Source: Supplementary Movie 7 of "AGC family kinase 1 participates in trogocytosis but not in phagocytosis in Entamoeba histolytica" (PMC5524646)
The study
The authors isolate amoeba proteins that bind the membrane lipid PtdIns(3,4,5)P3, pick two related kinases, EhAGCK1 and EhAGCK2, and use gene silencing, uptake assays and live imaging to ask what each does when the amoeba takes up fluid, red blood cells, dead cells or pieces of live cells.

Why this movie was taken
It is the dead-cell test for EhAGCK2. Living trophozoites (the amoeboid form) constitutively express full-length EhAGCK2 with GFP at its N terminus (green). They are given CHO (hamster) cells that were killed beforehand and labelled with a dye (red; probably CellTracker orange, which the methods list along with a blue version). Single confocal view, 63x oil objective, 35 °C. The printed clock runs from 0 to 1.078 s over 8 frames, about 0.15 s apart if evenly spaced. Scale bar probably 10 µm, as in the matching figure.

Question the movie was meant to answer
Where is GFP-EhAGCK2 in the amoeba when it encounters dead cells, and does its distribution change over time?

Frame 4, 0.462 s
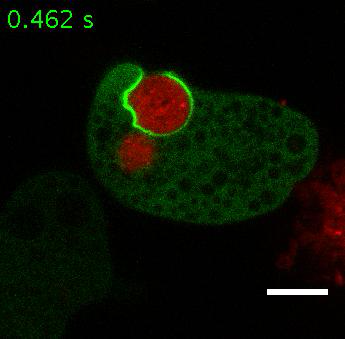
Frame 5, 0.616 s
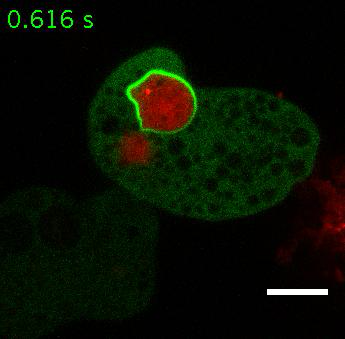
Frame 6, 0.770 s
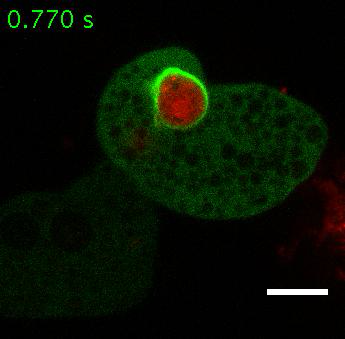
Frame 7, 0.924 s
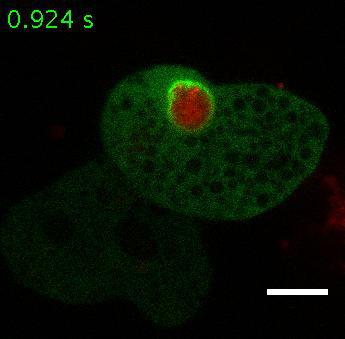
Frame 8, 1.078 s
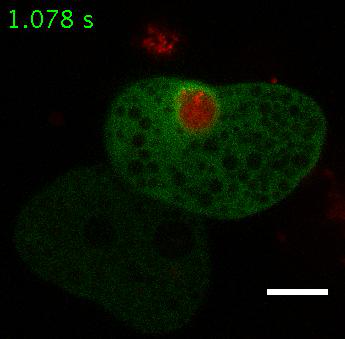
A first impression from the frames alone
EhAGCK2 leaves the enclosed phagosome unevenly, with the last-covered side retaining it longest. Seen: after enclosure in this plane the lower flank drops first (frame 6), then the original opposite-lip side (frame 7), while the arc beneath the lobe persists until it becomes a diffuse patch in frame 8. Total rim signal falls by more than half while the cytosol holds steady. Inference: release may follow membrane age or a closure-linked lipid phosphatase rather than inward transport, since the phagosome is still at the surface. The cut through the prey shrinks at the same time, so a plane shift could produce part of the sequence.

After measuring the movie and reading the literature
Kinase fades unevenly from a new phagosome
After an amoeba closes its membrane around a dead cell, a signalling kinase fades from the new compartment and is seen longest on the side facing the cell surface, but the authors already drew this on the same frames, that side was usually brighter to begin with, and a true delay there showed in only one of three phagosomes measured.

The decisive tests, a volume stack, a sealing dye and a lipid sensor, cannot be run on these files, and the fractional test that could be run came out mostly against a delayed closure side: 1 of 3 phagosomes.

In Movie 7 the amoeba closes over a dead cell between frames 4 and 5, in this plane, leaving the prey lined with GFP-EhAGCK2. In peak brightness the order the first reader gave is there: left-lower flank at frame 6, original-lip side at frame 7, and the arc under the lobe last. The total rim signal falls to 30% while cytosol stays steady.

The sequence is less clean than it looks. The base was already the dimmest part of the open cup. As fractions of frame 5, the base has not led at frame 6 (0.97) and has lost least by frame 8 (0.54, very weak signal), while the right side has lost most (0.22). Only at frame 7 does the top stand out (1.12 against 0.65-0.79), and saturation at frames 5-6 inflates that. The plane also shifts: the prey cut shrinks from 28 to about 21 px. An oblique cut blurs the rim, which accounts for much of the early left-flank drop, but a uniform shell would keep at least 90% of its total, so a real loss is likely.

Two red-cell phagosomes in Movie 3 also lose the kinase and are also brighter on the surface side. Yet neither shows that side holding on longer: in one it keeps 33% while the other sides keep 34-58%, in the other the bright sectors each keep about half. The deep sides there are near the noise floor, so base-first loss could be missed. Two more dead-cell events in Supplementary Fig. 17 show the brighter surface side by eye, but end before the rim is gone.

The finding is in the source paper. The text says the protein dissociates from the base in the direction marked in Supplementary Fig. 18, which is this movie with arrows. It is not quantified there. The nearest other paper opened, PMC9122207, places EhPTEN1 on the closing side just after closure; whether it removes the kinase is untested, and the movies do not agree on what it should predict.

What is seen is loss from an already uneven rim, in three phagosomes. Cause, membrane age and any role of a phosphatase are untested. What remains new is only a caution: the published direction may be largely a gradient fading, plus one frame of delay at the top.

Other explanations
(1) True directional release, base first and closure side last, as the authors draw it (about 25%). For: frame 7 of Movie 7; lower RBC flank falling while the closure side fills. Against: base at 0.97 at frame 6 and 0.54 at frame 8, not the greatest loss; 0 of 2 RBC phagosomes show closure-side delay. 
(2) Plane shift alone in Movie 7 (about 15%). For: shrinking prey cut, wider rim, second prey body gone. Against: shell model keeps at least 0.90 of total; loss also in 2 of 2 RBC phagosomes, the upper at radius about 20 px throughout. 
(3) Membrane-age clock (a version of 1): the right lip, covered before frame 1, still had peak 5.5 at frame 6 when the later-covered left flank had 3.8. Blur weakens this counter-example, and by frame 8 the right side had lost most (0.22 left), which would favour age. Undecided. 
(4) Closure-linked EhPTEN1: it sits on the closing side just after closure (PMC9122207), which, if active at once, predicts early loss there. Movie 7 runs against it; the upper RBC phagosome, where the closure side loses the larger fraction, does not. Undecided. 
(5) Bleaching (under 2%): cytosol steady in Movie 7.

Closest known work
PMC5524646 (source, opened in passages, with figures): same event and direction, reported and drawn. Differs only in having no rim measurement, no focus check, and no fractional comparison. 
PMC9122207 (opened in passages): GFP-EhPTEN1 during dead-CHO phagocytosis is at the leading edge, on the closing side just after closure, then gone; same amoeba and prey, different protein. 
PMC11642994 (opened in passages): repeats that both kinases are transient; no spatial order. 
PMC6563779 (opened in passages): review; PtdIns(3,4,5)P3 at cups, PtdIns3P at the cup bottom before closure. 
PMC7614961 (abstract only): Dictyostelium PIP3 cups; order of loss not tested. 
Left as new: only the measurement that fractional loss is not consistently delayed on the closure side (1 of 3), a caution on the published direction.

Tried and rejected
Bleaching (steady cytosol). Plane shift as the whole cause (shell model). My first draft said the base leads as the main account (75%); withdrawn after the fractional comparison. Peak values in a check are biased upward by taking a maximum; a check replaces them with a noise floor. Clipped totals of a check replaced by a check. Movie 6 rim numbers unusable. Side note, inference only: the movie clocks may be minutes printed as seconds. Steps of 0.104, 0.154 and 0.20 are near 2, 3 and 4 times 3.1 s in minutes, supplementary montages step by 3.10 s, and the prey moves about 24 px (roughly 4 micrometres) in 0.46 printed s. Methods passages read give no interval, so unconfirmed.

